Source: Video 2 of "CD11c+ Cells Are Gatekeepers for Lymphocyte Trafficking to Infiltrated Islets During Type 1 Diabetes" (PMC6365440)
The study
The authors use intravital 2-photon microscopy of the surgically exposed pancreas in anaesthetised non-obese diabetic (NOD) mice, a model of type 1 diabetes, to study how T cells get from the blood into islets and what controls this.

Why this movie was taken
It looks at one small region of an islet in a live NOD.CD11c-mCherry mouse, chosen around a transferred T cell at a vessel. The T cells are islet antigen-specific BDC-2.5 CD4 T cells, activated in culture, dye-labelled and injected intravenously (methods: about 30 min before imaging). Single panel, showing a 3-dimensional surface rendering made from the fluorescence, not raw images. Blue: transferred T cells. Green: CD11c+ cells (mCherry reporter). Red: vascular volume, filled with injected fluorescent dextran. Colours are assigned in the rendering. The printed clock is min:sec and runs from 00:00 to 30:00; the frame interval is not stated. Scale bar 10 µm.

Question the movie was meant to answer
Where is the T cell relative to the vessel and to CD11c+ cells, and do its position, shape and any contacts change over time?

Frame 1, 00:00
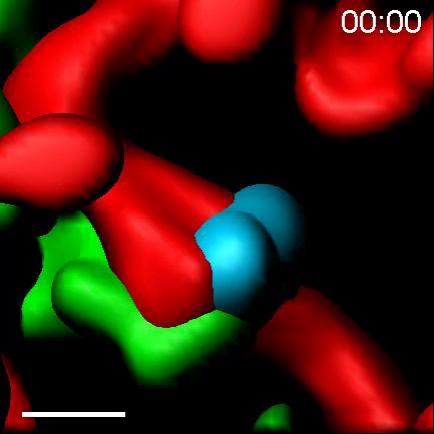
The islet is laced with capillaries that supply its endocrine cells, and these vessels are the route by which circulating T cells reach the tissue. In general, an effector T cell arrests on endothelium through integrins, then crawls and squeezes through the wall. CD11c+ cells, mostly macrophages and dendritic cells in islets, sit against these vessels; in other work they present islet antigen, and some extend processes toward the lumen. The BDC-2.5 T cells recognise a beta-cell antigen and were activated beforehand, so this movie can test whether such a cell stays at the vessel, moves through it, or engages a CD11c+ neighbour.

At the start, T-cell signal forms two rounded lobes, each roughly 7–9 µm across, at a break between two dextran-filled vessel stretches. The lobes are about as wide as the capillary, so T cells are probably lodged in the lumen and excluding dextran, though a position in or against the wall is possible. They could be two cells or one constricted cell. A CD11c+ cell lies along the same vessel, and its elongated body reaches the base of the nearer lobe. That places them within contact range, but a smoothed surface rendering cannot prove membrane contact, and one frame cannot show arrest.

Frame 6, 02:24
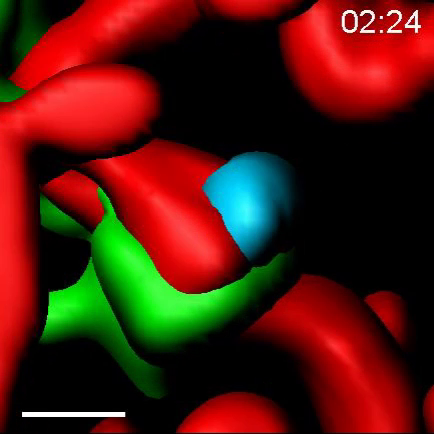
The T cell is holding its place at the vessel rather than being carried off by flow or crawling away. The vessels and the T cell have shifted together by a few micrometres, so most of that movement is probably tissue drift, and the T cell still caps the same dextran-filled stretch at the gap. Activated T cells in other vessels often crawl several micrometres per minute, so staying here for over two minutes fits integrin-mediated arrest, although physical lodging in a narrow capillary would look the same.

The two lobes have become a single body about 9–10 µm across, first elongated and then rounder. This favours one deformable T cell over two, though departure of a second cell or surface merging remains possible.

The CD11c+ cell now reaches farther beneath the T cell, its arm spanning much of the gap between vessel stretches. It may be probing the vessel wall or the T cell, but proximity alone does not show antigen recognition.

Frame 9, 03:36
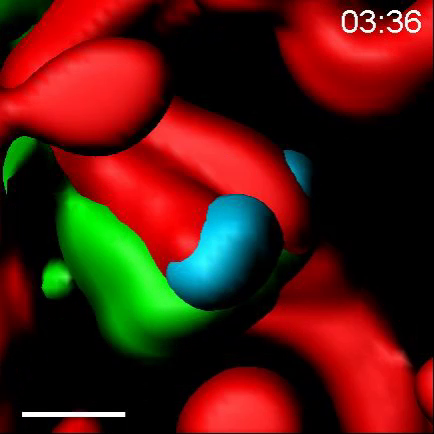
The T cell is shifting along the vessel wall or within the lumen, so it is not fixed in place as I suggested at 02:24. Relative to nearby vessels it has moved about 5-7 µm in 72 seconds, a pace compatible with crawling, though passive displacement by flow or tissue motion could contribute. It has become a crescent capping the end of one dextran-filled limb, and plasma now fills a second limb beside it. The T cell has probably uncovered part of the lumen, letting dextran past.

A small separate patch of T-cell signal now lies across that second limb. It could be a second cell or part of the same cell hidden behind plasma, so the single-cell reading is less secure.

The T cell's lower edge now closely borders the CD11c+ cell's arm, widening their apparent apposition; whether membranes touch is unresolved. The CD11c+ cell's side branches have gone from view, but a neighbouring vessel has largely vanished too, so a depth shift is likelier than retraction.

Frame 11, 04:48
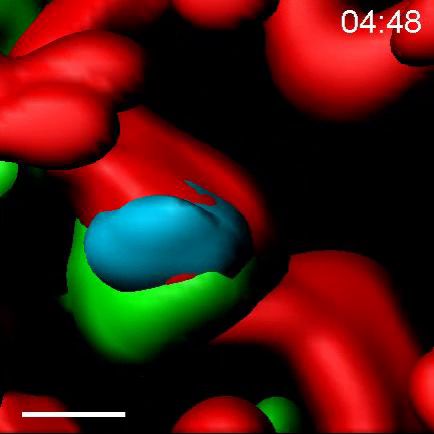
The T cell is spreading along the CD11c+ cell rather than simply crawling past it. It has lengthened from a crescent to a body about 16 µm long. Its far end has moved only about as much as the surrounding vessels, while the opposite end has advanced roughly 5 µm beyond that drift, toward the CD11c+ cell's main body. One anchored end with an advancing front fits active, actin-driven spreading, though rotation or more of the cell coming into view could contribute.

The CD11c+ cell now cups the T cell's underside and overlaps part of its lower edge, so their apparent apposition has widened. This could be antigen-dependent engagement, or two cells sharing a narrow space.

Dextran still borders the T cell above, with a sliver beneath, and a thin pointed T-cell projection lies within the plasma signal. That favours a cell at least partly in the lumen, without evidence of completed exit. The separate T-cell patch is no longer visible; it may have merged, moved or become hidden.

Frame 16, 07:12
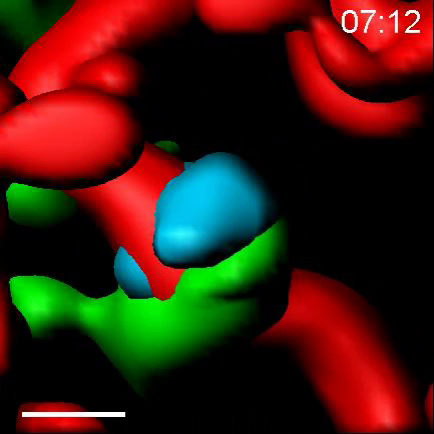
The T cell reverses much of the spreading I described at 04:48 while staying beside the CD11c+ cell. At 06:00 it is still elongated, but lies obliquely across the vessel. By 07:12 its bulk has rounded to about 11 µm and, after allowing for tissue drift, moved roughly 5 µm away from the CD11c+ cell's main body. It now covers the place where the second dextran-filled limb ran, so it may be plugging or hiding that limb.

A small T-cell patch remains near the former advancing end, with plasma between it and the bulk. One cell could be draped around the plasma column, pulling its bulk back while one end stays attached; two cells are also possible. Neither arrangement establishes exit through the wall.

The CD11c+ cell still borders both parts: its arm follows the bulk's underside and its body meets the patch. Its side branch has reappeared by 06:00 and reaches no farther at 07:12, so this may be a process returning into view as readily as one being extended.

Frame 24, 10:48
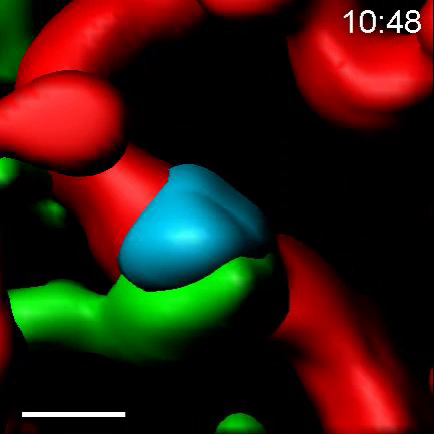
The T cell is repeatedly changing shape and position at one vascular site without leaving its CD11c+ neighbour. By 08:24 it has spread into a single body about 13 µm wide, and the former patch's position is now continuous with the bulk. This favours one draped cell, although a furrow at 10:48 leaves two abutting cells possible.

At 09:36 its visible bulk lies several micrometres farther from the CD11c+ cell's main body, with plasma in the space between, and it meets only the arm. By 10:48 it has returned and rebuilt a broad border with the CD11c+ cell. Plasma filling and leaving the same space suggests that the T cell is shifting within or against the lumen, although overlying plasma may exaggerate the retreat.

Such back-and-forth movement fits a tethered cell probing locally, perhaps held by integrins or antigen recognition. The CD11c+ cell borders the plasma when the T cell withdraws, which supports a position at the vessel wall. Exit is still not shown.

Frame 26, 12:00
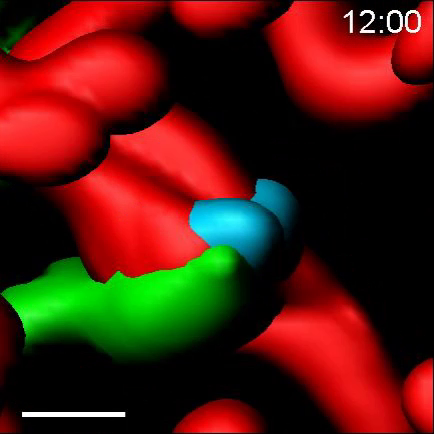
The visible T-cell signal withdraws from most of its broad border with the CD11c+ cell and shifts along the vessel toward the other dextran-filled stretch. Its trailing edge has moved about 7 µm and its leading edge only about 3 µm, more than the small, uneven displacement of nearby structures. The visible T-cell area has also fallen by half, which a simple retreat would not require, so plasma in front of the cell, or a change in depth, probably hides much of it. A contracting rear is possible but not established.

Plasma fills the space it seems to have left and borders the CD11c+ cell directly, supporting a T cell in or against the lumen and not beyond the wall. Dextran surfaces have enlarged across the field, however, so the rendering may exaggerate the uncovering.

The CD11c+ cell's rounded tip now overlaps the T cell's lower edge, leaving a small apparent contact that might tether it, if the membranes touch.

The furrow seen at 10:48 now separates two lobes, so two cells are again plausible alongside one cell straddling or squeezing past an obstruction.

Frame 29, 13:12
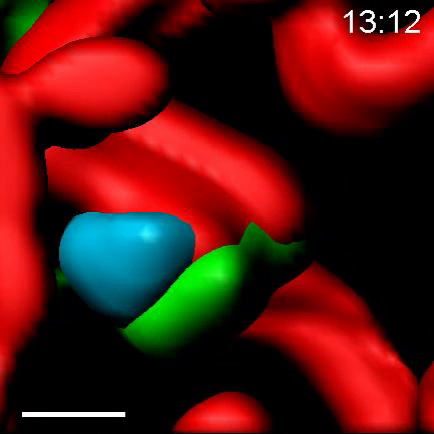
The T-cell signal has reversed direction again, swinging back along the CD11c+ cell and over its main body. Its visible center has moved about 12 µm in 72 seconds while most nearby vessels shifted far less. That is about 10 µm per minute, close to the roughly 9 µm per minute reported for CD4 T cells crawling in glomerular capillaries (PMC5821889). Crawling could therefore account for it, as could a push by flow on a loosely held cell. The visible area has doubled, however, so part of the shift may be signal that was hidden at 12:00. Both lobes have left the gap and one smooth body about 13 µm wide has appeared, favouring a single deformable cell, unless one of two cells departed or they merged in the rendering.

Plasma now fills a rounded limb end where the T cell had been. The T cell in turn occupies much of the space that plasma filled at 12:00, as expected if it moved within the lumen or along its wall. Its far side borders no dextran, so partial exit is possible but unproven.

The CD11c+ arm follows the T cell's flank and a fragment shows beyond it, so the T cell probably hides the CD11c+ body. A thin CD11c+ process near the vacated site may have extended or simply been uncovered.

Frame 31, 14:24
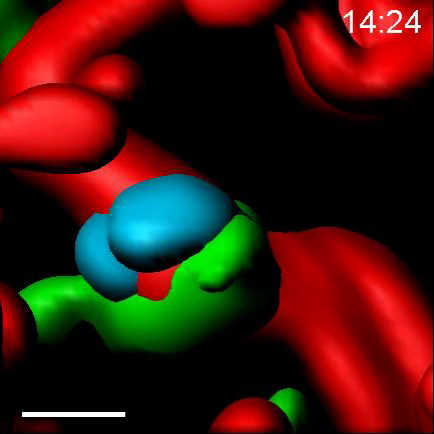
The T-cell signal swings back toward the gap while keeping its border with the CD11c+ cell, another reversal within the same vascular site. The larger lobe, about 12 µm long, now sits roughly 6 µm from the body's previous center, while a smaller lobe remains near the old position. One cell could have sent its bulk forward while its rear lagged, but the sharp edge where one lobe overlaps the other makes two cells plausible again, weakening the single-cell reading at 13:12.

The CD11c+ cell's body and a process on its far side are visible again, supporting the idea that the T cell had hidden them. Its knobbed arm borders the larger lobe and its body meets the smaller one, so it may be touching both ends of one cell or two T cells.

Plasma lies behind the T-cell signal and shows in a small space between the lobes and the CD11c+ cell, which still favours a position in or against the vessel. Vessels have shifted unevenly by up to several micrometres, so tissue motion probably contributes, and exit remains unproven.

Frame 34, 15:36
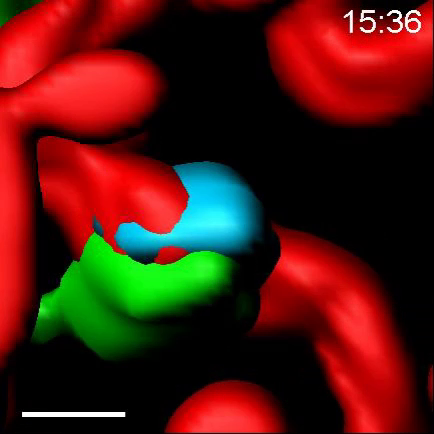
The T cell now shows its bulk nearer the other vessel stretch, with a narrow strip of signal left along the CD11c+ cell. Its leading edge lies about 3 µm farther that way than at 14:24. The upper vessels shifted about as far in the same direction, while the CD11c+ arm's tip and a lower rounded vessel moved about 2 µm the opposite way, so crawling cannot be separated cleanly from uneven tissue motion.

Plasma now lies in front of much of the T cell as well as in a small pocket beneath it, as expected if plasma passes around a cell partly in the lumen. The visible T-cell area has fallen by more than a quarter, and the plasma's edge cuts the upper border of the strip. The strip could therefore be a lagging rear, or only the exposed margin of a broader cell behind plasma. Its continuity with the rounded bulk again favours one cell, though a tiny detached patch beyond it could be a hidden part or a second cell.

The CD11c+ cell's arm has become a thick ridge under the strip and bulk, preserving their close border. That could tether the T cell here, but binding and exit remain unproven.

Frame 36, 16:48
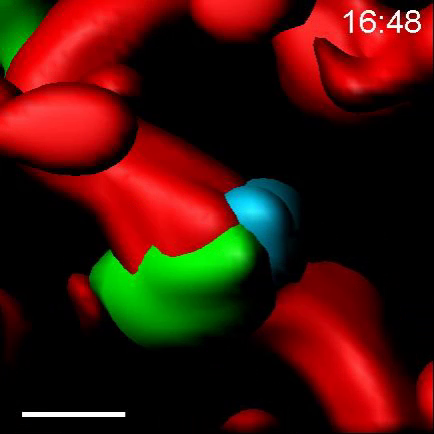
The T cell now shows only a compact body in the gap between the two dextran-filled stretches, about 7 µm across and 10 µm along its longer axis. Its visible area is half that at 15:36, and plasma and the CD11c+ cell cut across its near side, so most of the missing signal is probably hidden. A rear pulled in toward the bulk would also remove the strip, but contraction alone would not be expected to halve the visible cell. The bulk's visible center has moved about 5 µm toward the far stretch. The CD11c+ arm's tip shifted about 2 µm that way and the neighbouring vessels by several micrometres the other way, so common drift does not explain it; real movement and the covering of its near side both could.

Plasma now reaches the CD11c+ cell along most of its upper edge, where the strip of T-cell signal had lain. The T cell meets only the tip of the CD11c+ arm, so the apparent contact has narrowed without being lost. With dextran on both sides of it, the T cell still looks lodged in or against the lumen. One long vessel has nearly vanished, which points to a depth change. A crease between overlapping lobes keeps two cells possible, and exit remains unshown.

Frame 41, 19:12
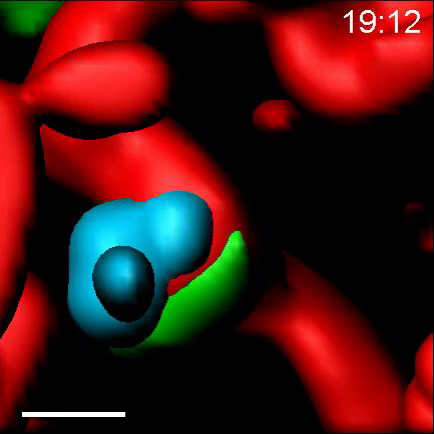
The T-cell signal swings back from the gap over the CD11c+ cell's main body, repeating the reversal seen at 13:12. At 18:00 the bulk spreads toward it and a separate T-cell patch sits against that body, with plasma between. By 19:12 these regions form one bilobed surface about 17 µm long, its center displaced roughly 13 µm over 2:24 while the upper vessels drifted the other way. Crawling by one draped cell fits, but so do two cells. The visible T-cell area has more than tripled since 16:48, so much of the apparent swing is probably hidden signal coming back into view.

The CD11c+ cell extends or reveals a far-side process at 18:00, and a second CD11c+ patch briefly borders the T cell across the vessel. The T cell later covers much of the CD11c+ body, with a plasma sliver separating them near one lobe.

The larger lobe bulges past the dextran outline, hinting at partial exit, though a T cell filling a side lumen would exclude dextran too. Its dark opening is probably where the rendering cuts the cell.

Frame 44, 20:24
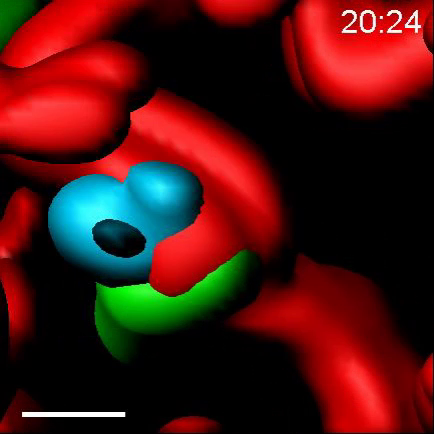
The T-cell pair of lobes pulls back from the CD11c+ cell's main body without letting go of it. Their joint center moves about 4 µm away, while the lower vessel and the CD11c+ tip shift 1–2 µm in other directions, so drift alone is unlikely. The lobes keep their arrangement as they move, which fits one constricted cell retracting its lower side, or two attached cells.

Plasma, a sliver at 19:12, now fills a pocket several micrometres wide between the smaller lobe and the CD11c+ cell. This again looks like a lumen reopening as the T cell withdraws, although the nearby vessel has also widened in the rendering. The T cell's border with the CD11c+ cell has shortened to about 5–6 µm, beneath the larger lobe, and uncovering has probably revealed the CD11c+ body and its side process.

The larger lobe still projects beyond visible dextran, leaving partial exit possible but unproven. Its cut opening has shrunk, so a depth shift probably contributes.

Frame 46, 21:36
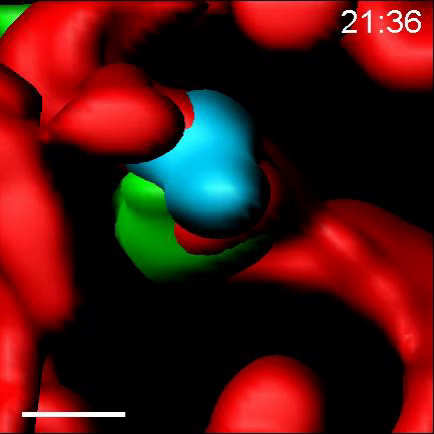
The T cell withdraws from the CD11c+ cell's main body and shifts back into the path of the curved vessel, another reversal at this site. Its center moves about 10 µm, but the CD11c+ cell and nearby vessels shift roughly 5–10 µm in broadly the same direction, so tissue motion explains half or more. Relative to the CD11c+ cell the T cell has moved about 7 µm, but relative to a lower rounded vessel hardly at all. Crawling or a push by flow is possible, though not separable here from uneven tissue motion.

The two lobes are now one smooth, waisted body about 14 µm long, favouring a single deformable cell. It occupies much of the space where the dextran-filled arc ran, leaving a thin plasma rim, as if plugging the lumen; the uneven vessel changes mean a depth shift could also hide plasma. This return weakens the hint of partial exit at 19:12–20:24.

The CD11c+ cell curls around the T cell's lower half, with an upper knob, probably uncovered, against its flank. That could maintain a tether, but plasma still separates them along the lower curve.

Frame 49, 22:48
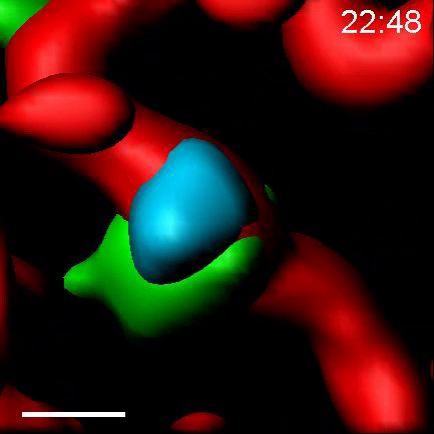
The T cell moves back into broad apposition with the CD11c+ cell, mainly by changing shape rather than travelling. Its center shifts about 5 µm, but the CD11c+ cell shifts nearly as far in the same direction and the vessels move unevenly by several micrometres, so most of this is probably tissue motion.

The waist at 21:36 has gone, leaving one smooth body about 14 by 11 µm and again favouring a single deformable cell. Its lower edge now fits the CD11c+ cup for roughly 15 µm, and the plasma rim between them has closed except for a small pocket at one end. It may be spreading against the vessel wall next to the CD11c+ cell, although a tilt could hide plasma.

Dextran fills the vessel up to the T cell and continues as a thin rim past its far side, as expected if the cell occupies much of the lumen; exit remains unshown. The CD11c+ cell shows a pointed side process again, extended or brought into view, directed away from the T cell.

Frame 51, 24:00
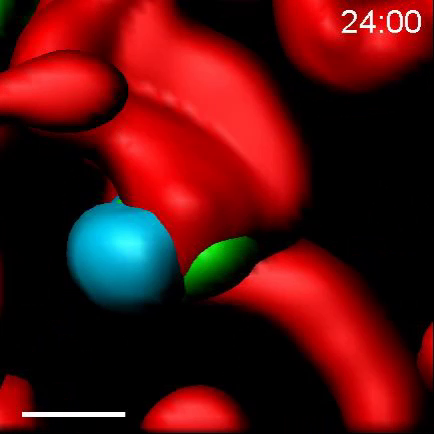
The T cell leaves the plasma column and rounds up over the CD11c+ cell's main body, giving the strongest hint so far of movement into or through the vessel wall. Its center shifts about 8 µm in 72 seconds, while the upper vessels drift 1–2 µm in a different direction and the CD11c+ arm's tip hardly moves, so tissue drift alone is unlikely. Crawling is probable.

The T cell has compacted from 14 by 11 µm to a sphere of about 10–11 µm, as if releasing its spread contact with the wall. Plasma fills its former site, as expected if it had been plugging the lumen, but dextran surfaces have swelled and a second broad limb has appeared, so a depth or signal change exaggerates the refilling.

Most of the T cell now lies outside visible dextran, bordering it on one side only. Similar positions at 13:12 and 19:12 reversed, so exit needs persistence to be convincing. The CD11c+ body is probably hidden behind the T cell, with its arm still abutting, so their association appears to continue.

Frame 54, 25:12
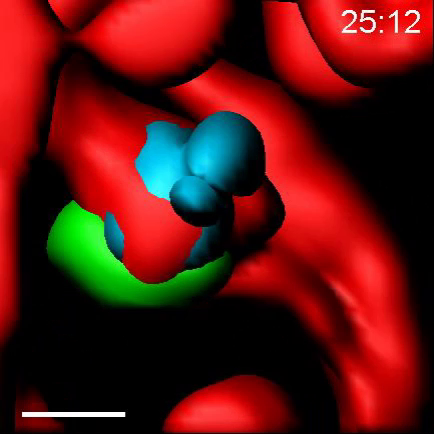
The T cell goes back into the plasma-filled vessel space, so the exit hinted at 24:00 did not persist and I withdraw it as strong evidence. The visible T-cell signal now centres about 11 µm from the former sphere, while the rounded vessel below shifted only about 4 µm, so tissue motion explains part of the move and crawling or flow probably the rest.

The compact sphere has given way to several lobes, the largest about 8 µm across, around a tongue of plasma that crosses in front of the T-cell signal. T-cell patches show on both sides of the tongue, as expected if one cell is draped around or squeezed within the lumen, though two cells remain possible. Dextran surfaces have swelled widely, so a depth or signal change may exaggerate both lobes and tongue.

The CD11c+ cell is uncovered as a crescent about 18 µm long, bordering the lower T-cell patches on both sides of the plasma. Their association therefore probably outlasts another reversal.

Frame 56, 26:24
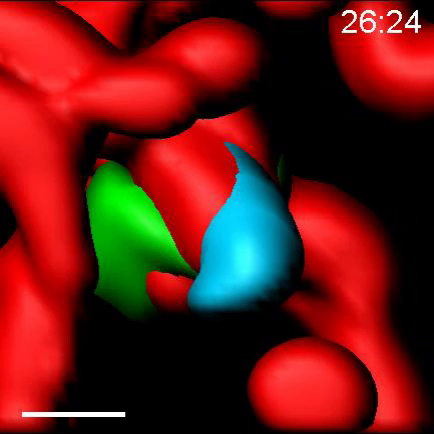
The T cell draws its lobes into one tapered body about 16 by 11 µm, and its broad border with the CD11c+ cell narrows to little more than a point. A single smooth body again favours one deformable cell, and the taper could be a trailing rear, though the ragged edge against the plasma suggests that dextran hides part of it.

The T cell's center shifts about 9 µm. The lower rounded vessel moves about as far but nearly at right angles to it, so simple drift of the whole tissue does not explain the change. Crawling down the vessel, a tilt, or uncovering of the lower part that plasma crossed at 25:12 could.

Plasma now separates the T cell from most of the CD11c+ body, which has changed from a crescent to an upright shape with a pointed arm reaching the T cell. That arm may keep a small tether, if membranes touch. A CD11c+ sliver also appears by the T cell's far flank, either a neighbour or a process of the same cell. With dextran along both flanks, the T cell still looks vessel-associated, and exit remains unshown.

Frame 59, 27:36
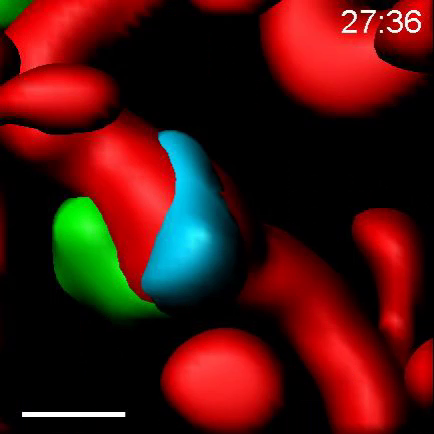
The T cell holds its place along the plasma column, a pause after the repeated reversals. Its center shifts about 5 µm, but the upper vessels and the lower rounded vessel move roughly 7–9 µm the same way, so tissue motion accounts for most of it. The small lag behind the vessels could be slow crawling or uneven drift.

The T cell stays one smooth body, about 17 by 10 µm, and its pointed end has become a blunt lobe lying along the plasma. It may be extending over the wall, or a part hidden by dextran at 26:24 is now visible. Plasma tapers to a wedge between it and the CD11c+ cell, with another dextran-filled stretch beyond, as expected if blood passes a cell partly filling the lumen. Several vessels have vanished, so depth has probably changed too, and exit remains unshown.

The CD11c+ cell lines the opposite side of the plasma as a crescent, its tail reaching beneath the T cell's lower end. Their apparent contact therefore persists, but only over a few micrometres.

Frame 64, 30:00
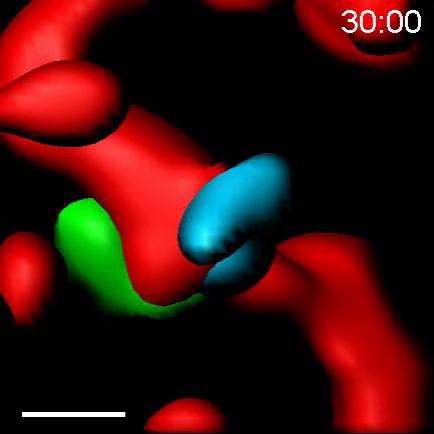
The T cell swings toward its CD11c+ neighbour once more, then pulls back into the gap between the two dextran-filled stretches. At 28:48 it lies across the plasma column's end, its lower tip pressed against the CD11c+ cell. By 30:00 its center has moved about 6 µm away, while the upper vessel and CD11c+ body hardly shift, so crawling or a push by flow is likelier than drift alone. Plasma fills the vacated space, as expected of a lumen reopening.

The CD11c+ cell curves beneath that plasma, and its thin tail, extended or uncovered, still reaches the T cell's smaller lobe. Its visible surface is now well under half that of the first ten minutes, and no side process has shown since 22:48, while T-cell and dextran extents have fallen little. It may have drawn in its processes, but fading mCherry or a change of depth would look alike. Two overlapping T-cell lobes leave the one-or-two-cell question open.

Across 30 minutes, T-cell signal stays at one vascular site, repeatedly changing shape and moving back and forth, almost always bordering the CD11c+ cell. Local tethering through antigen recognition or integrins probably explains this, but confinement in a narrow vessel could too. Completed exit was never shown.

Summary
Islet capillaries bring circulating T cells to the tissue, and CD11c+ cells lie along these vessels where they could meet an arriving cell. Over 30 minutes, the BDC-2.5 T-cell signal stays at one vascular site: its visible center typically shifts about 6 µm every 72 seconds, before drift correction, yet ends about 3 µm from where it began. At 00:00, 16:48 and 30:00 it sits mainly in the gap between two dextran-filled stretches, with the CD11c+ cell at its edge. At 04:48, 10:48, 19:12 and 22:48 it spreads or shifts over the CD11c+ cell, which at 10:48 and 22:48 cups its lower side. Plasma signal usually fills the space the T cell leaves, so the cell is probably moving within the lumen or against its wall. However, less of the T cell is usually visible when it is in the gap, most clearly at 12:00 and 16:48, so plasma passing in front of it, and depth shifts, exaggerate some reversals. Positions beyond visible dextran at 13:12, 19:12 and 24:00 were followed by returns, so completed exit was never shown. Integrin adhesion or antigen recognition could hold the cell here; so could a narrow lumen. Tissue drift accounts for part of the apparent movement, and the number of T cells is unresolved.

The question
The movie answers this partly. It clearly shows T-cell signal remaining beside the vessel and close to one CD11c+ cell for 30 minutes while its shape and position change. The surfaces border each other broadly at 10:48 and 22:48, narrowly at 16:48, and only at a thin CD11c+ tail at 30:00. The apparent contact therefore looks prolonged but variable in extent. Dextran beside or around the T cell at 22:48 and 30:00 favours a position in or against the lumen. Thirty minutes without exit does not mean failure: in the study's other movie, one tracked T cell stays intravascular for over 70 minutes before its track is marked as exited. Smoothed surfaces, without an endothelial marker, cannot place the cell relative to the wall, prove membrane contact or show antigen recognition. One example without a comparison also cannot show that the CD11c+ cell controls the T cell's behaviour.

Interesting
1. The T cell repeatedly shuttles between the gap and the CD11c+ cell (10:48, 16:48, 22:48, 30:00). This could be tethered searching for antigen or an exit site. I am fairly sure that its visible center reverses, less sure how far the whole cell travels, and unsure of the cause. Drift-corrected 3D tracking with MHC-II or integrin blockade, and polyclonal T cells for comparison, would test it.

2. The T cell may intermittently plug the capillary: plasma fills the space beside the CD11c+ cell at 16:48 and 30:00, but the T cell occupies much of it at 10:48 and 22:48. Local perfusion could vary as a result. Confidence is moderate for displacement of plasma and low for altered flow, because dextran filling does not measure flow and overlying plasma can hide the cell. Fast line scans of red blood cells with an endothelial label would test it.

3. The CD11c+ cell changes from a cup at 22:48 to a crescent with a thin tail at 30:00. Its side processes come and go until 22:48 and are then absent, and its visible surface ends well under half that of the first ten minutes. It may be drawing in or reshaping around the T cell. Confidence is low, because fading mCherry or depth shifts could produce the same change. Raw z-stacks with a membrane label, comparing CD11c+ cells with and without T-cell neighbours, would test it.

